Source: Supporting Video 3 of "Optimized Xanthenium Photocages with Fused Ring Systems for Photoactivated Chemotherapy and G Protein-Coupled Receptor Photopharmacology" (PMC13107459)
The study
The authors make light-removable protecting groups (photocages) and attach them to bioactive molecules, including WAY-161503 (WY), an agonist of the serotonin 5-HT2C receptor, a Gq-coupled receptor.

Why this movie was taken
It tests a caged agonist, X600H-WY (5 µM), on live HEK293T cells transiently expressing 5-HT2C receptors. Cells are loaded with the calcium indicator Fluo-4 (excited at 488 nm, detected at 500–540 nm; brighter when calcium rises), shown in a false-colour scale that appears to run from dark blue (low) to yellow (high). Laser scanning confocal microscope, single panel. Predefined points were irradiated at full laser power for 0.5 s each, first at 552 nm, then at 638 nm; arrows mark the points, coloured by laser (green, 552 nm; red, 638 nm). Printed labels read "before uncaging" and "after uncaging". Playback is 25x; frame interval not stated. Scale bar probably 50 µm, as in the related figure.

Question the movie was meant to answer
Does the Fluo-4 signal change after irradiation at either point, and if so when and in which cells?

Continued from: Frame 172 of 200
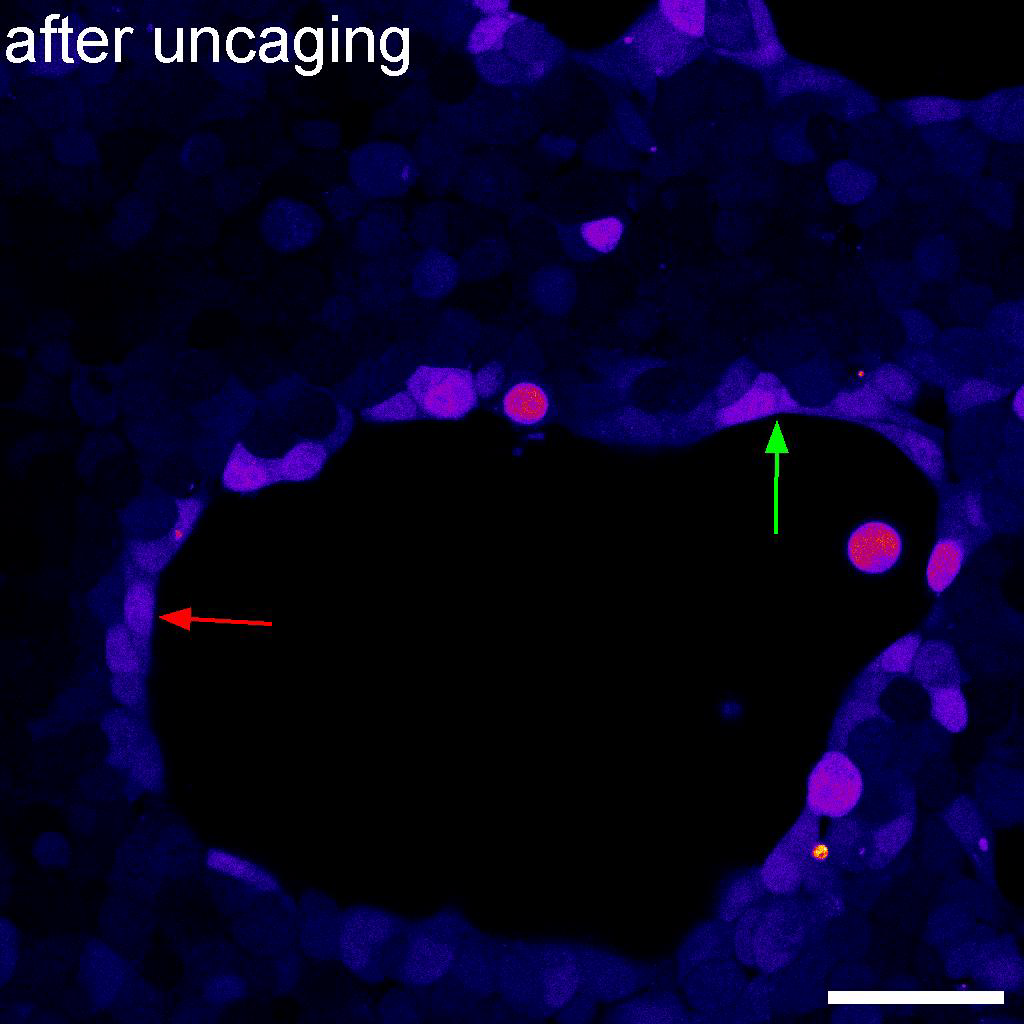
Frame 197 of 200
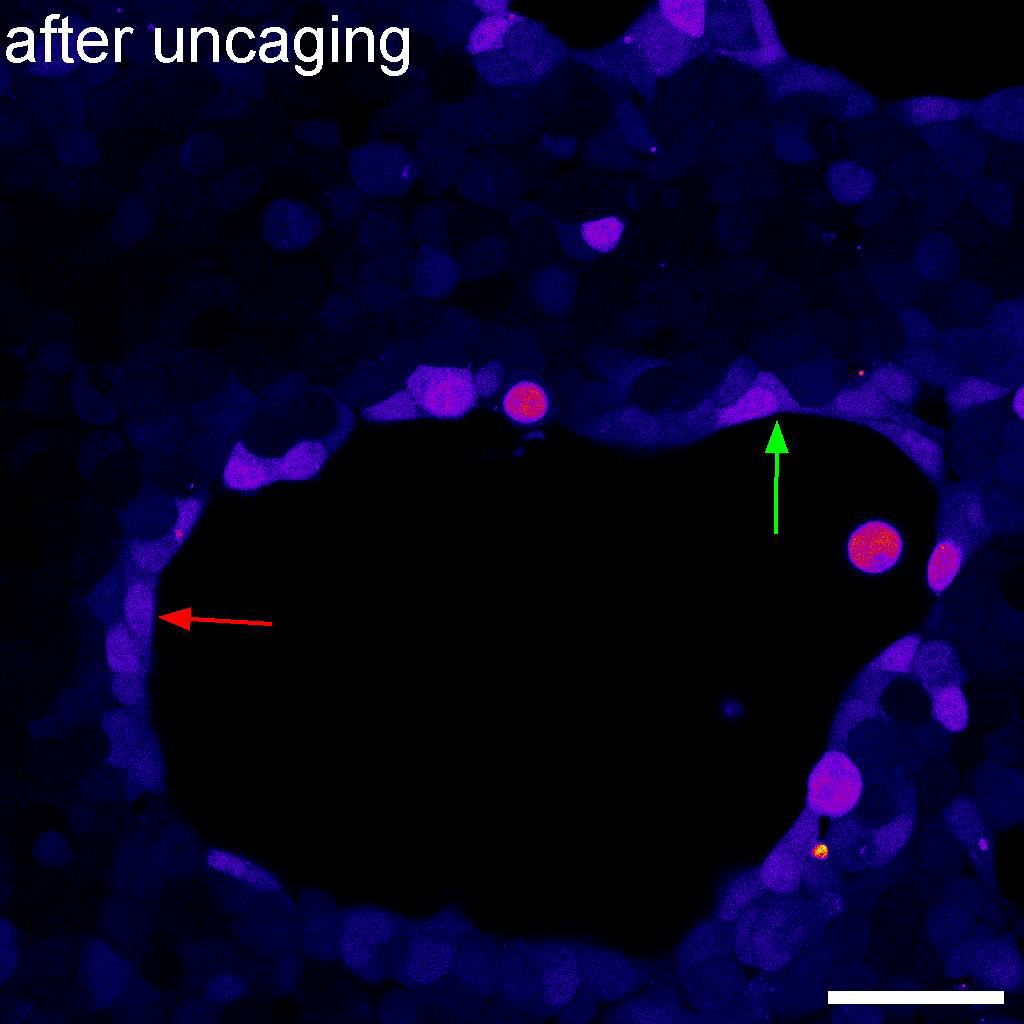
The target cells' responses have nearly levelled off, short of full recovery. Both lose only slightly more Fluo-4 signal, and each still keeps about two fifths of its rise, roughly twice its resting level. The 552 nm cell stays clearly brighter than adjoining cells, while the 638 nm cell now matches one neighbour that has itself slowly brightened. Neither rises again. Calcium entry and leak may now almost balance removal by SERCA and plasma-membrane pumps at a raised level. The bright round cells stay nearly level.

A dim cell some 50 µm from the 638 nm target flares to more than twice its resting level, peaking near frame 182, and has largely faded by the end. The cell directly behind the target brightens again too, its third rise. The distant flare starts too long after the pulse to count as simple agonist spread and may be spontaneous; the repeated rises next to the target are harder to assign.

Overall, this movie shows a strong, partly reversible calcium rise after each wavelength, a few weak or late changes nearby, and no wave. That supports uncaging of X600H-WY, but without receptor-free or light-only controls here, 5-HT2C activation cannot be separated from transient light damage.

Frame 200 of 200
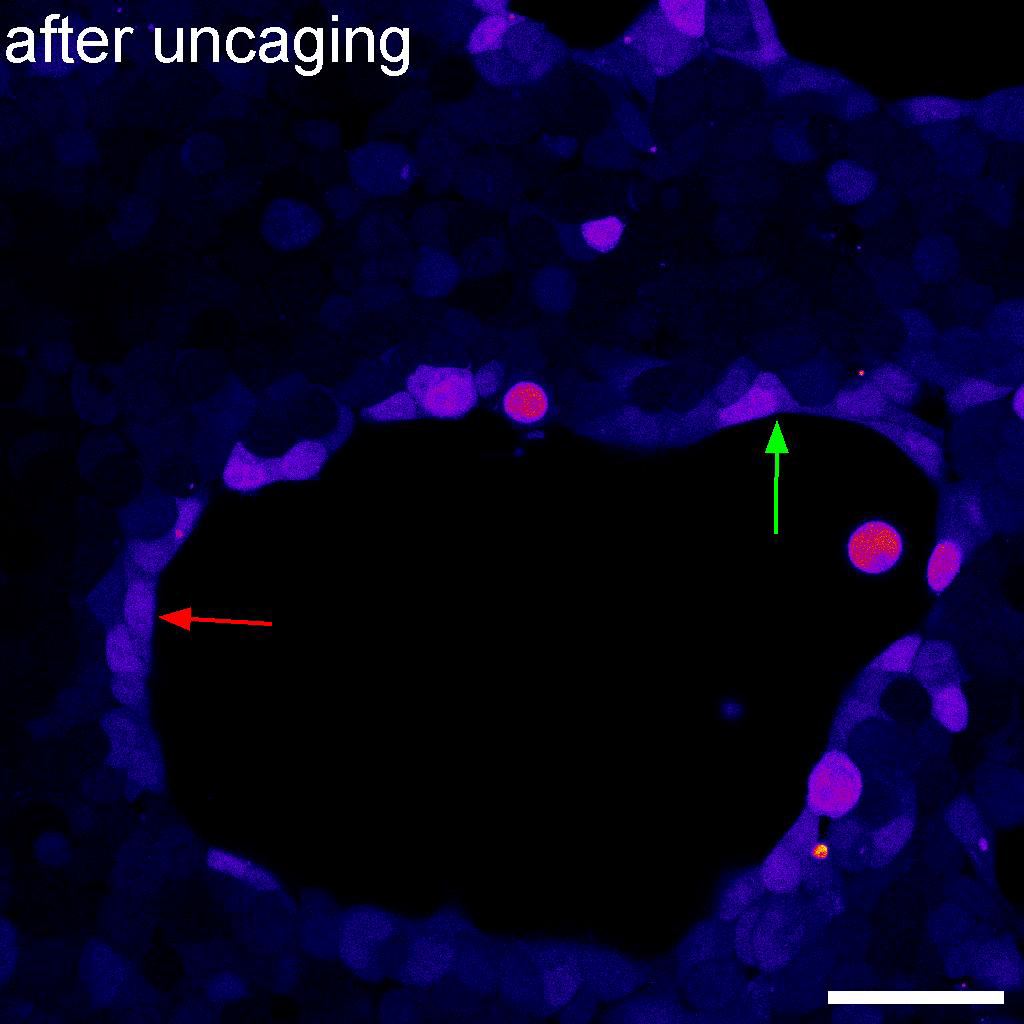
The target cells do not visibly change over these last few frames. Both hold the Fluo-4 levels they had reached, each still about twice its own resting level. The 552 nm cell remains clearly brighter than the cells beside it, and the 638 nm cell is level with its closest neighbour along the edge. The bright round cells also stay level. Calcium supply and removal therefore look nearly balanced at both targets, although so short an interval could hide slow clearance.

The movie ends without a second release in either target and without a wave, which fits a single local dose of WY whose effect has largely faded, through dilution or receptor desensitization. The excess left in both target cells remains unexplained: weak lingering IP3 signalling and incomplete repair after the pulse would both look like this.

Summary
HEK293T cells, some carrying 5-HT2C receptors, sit in X600H-WY, whose cage should keep WY from activating the receptor. Light-freed WY should drive Gq and phospholipase C-β to make IP3, which releases endoplasmic reticulum calcium that Fluo-4 reports. The frame interval is not given, so times are frame numbers. Both target cells stayed flat until the pulses (frames 1 to 50), while a few cells elsewhere changed slowly on their own. Both targets began to rise at frame 51 and climbed together until about frame 70, to roughly four times rest in the 552 nm cell and three times in the 638 nm cell. The 552 nm cell was recovering by frame 97; the 638 nm cell held its plateau until about frame 115, then fell. Both then declined slowly and ended at about twice rest, keeping some two fifths of their rise. Pumps probably cleared the calcium as WY dispersed or receptors desensitized. A few nearby cells changed weakly or late, and no wave crossed the sheet.

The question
Yes: Fluo-4 rises after irradiation at both points, in the cell at each target. Both rises start in the first frame labelled "after uncaging" (51), so the movie does not resolve the order of the two pulses, and seconds cannot be given without the frame interval. The targets are about 180 µm apart if the scale bar is 50 µm, so each response is local. Other cells changed too. The next edge cell from the 552 nm target rose by about a fifth from frame 51, and a small part of it flared more than threefold at frames 94 to 140. The cell behind the 638 nm target rose repeatedly from about frame 72. The cause is only partly answered: place and timing fit uncaging and 5-HT2C activation, but without light-only or receptor-free controls here, transient photodamage remains possible. With a different caged WY, 488 nm light without the compound raised no calcium (PMC10557072); that does not cover the lasers and cage used here.

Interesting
First, the strong response stays within one cell at each point, with only weak or late changes nearby. With another caged WY, cells responded within about 100 µm of the light (PMC10557072), so diffusion could reach neighbours. Here most may lack receptor, or receive too little WY. The small neighbouring changes are real, but spontaneous activity elsewhere in the sheet keeps their cause open. A fluorescently tagged receptor, with WY puffed over the same cells afterwards, would show which neighbours can respond.

Second, the 638 nm cell rises less but holds its plateau longer. Less WY freed, lower receptor expression or slower clearance could explain this. I am confident of the difference, but not that wavelength causes it: in two companion movies of the assay, the faster target is the 552 nm cell in one and the 638 nm cell in the other. Many cells per laser, with pulse order swapped and a receptor antagonist or caged-compound-free control, would test it.

Third, many cells lining the gap have brighter Fluo-4 than the interior sheet even at rest, and several brighten slowly through the movie. They could load more dye, be thicker in the imaged plane, or hold higher resting calcium; focal drift could add to the slow rise. The pattern is fairly clear, its meaning uncertain. A ratiometric indicator such as Fura-2 would separate calcium from loading, and could also test the residual signal in both target cells.

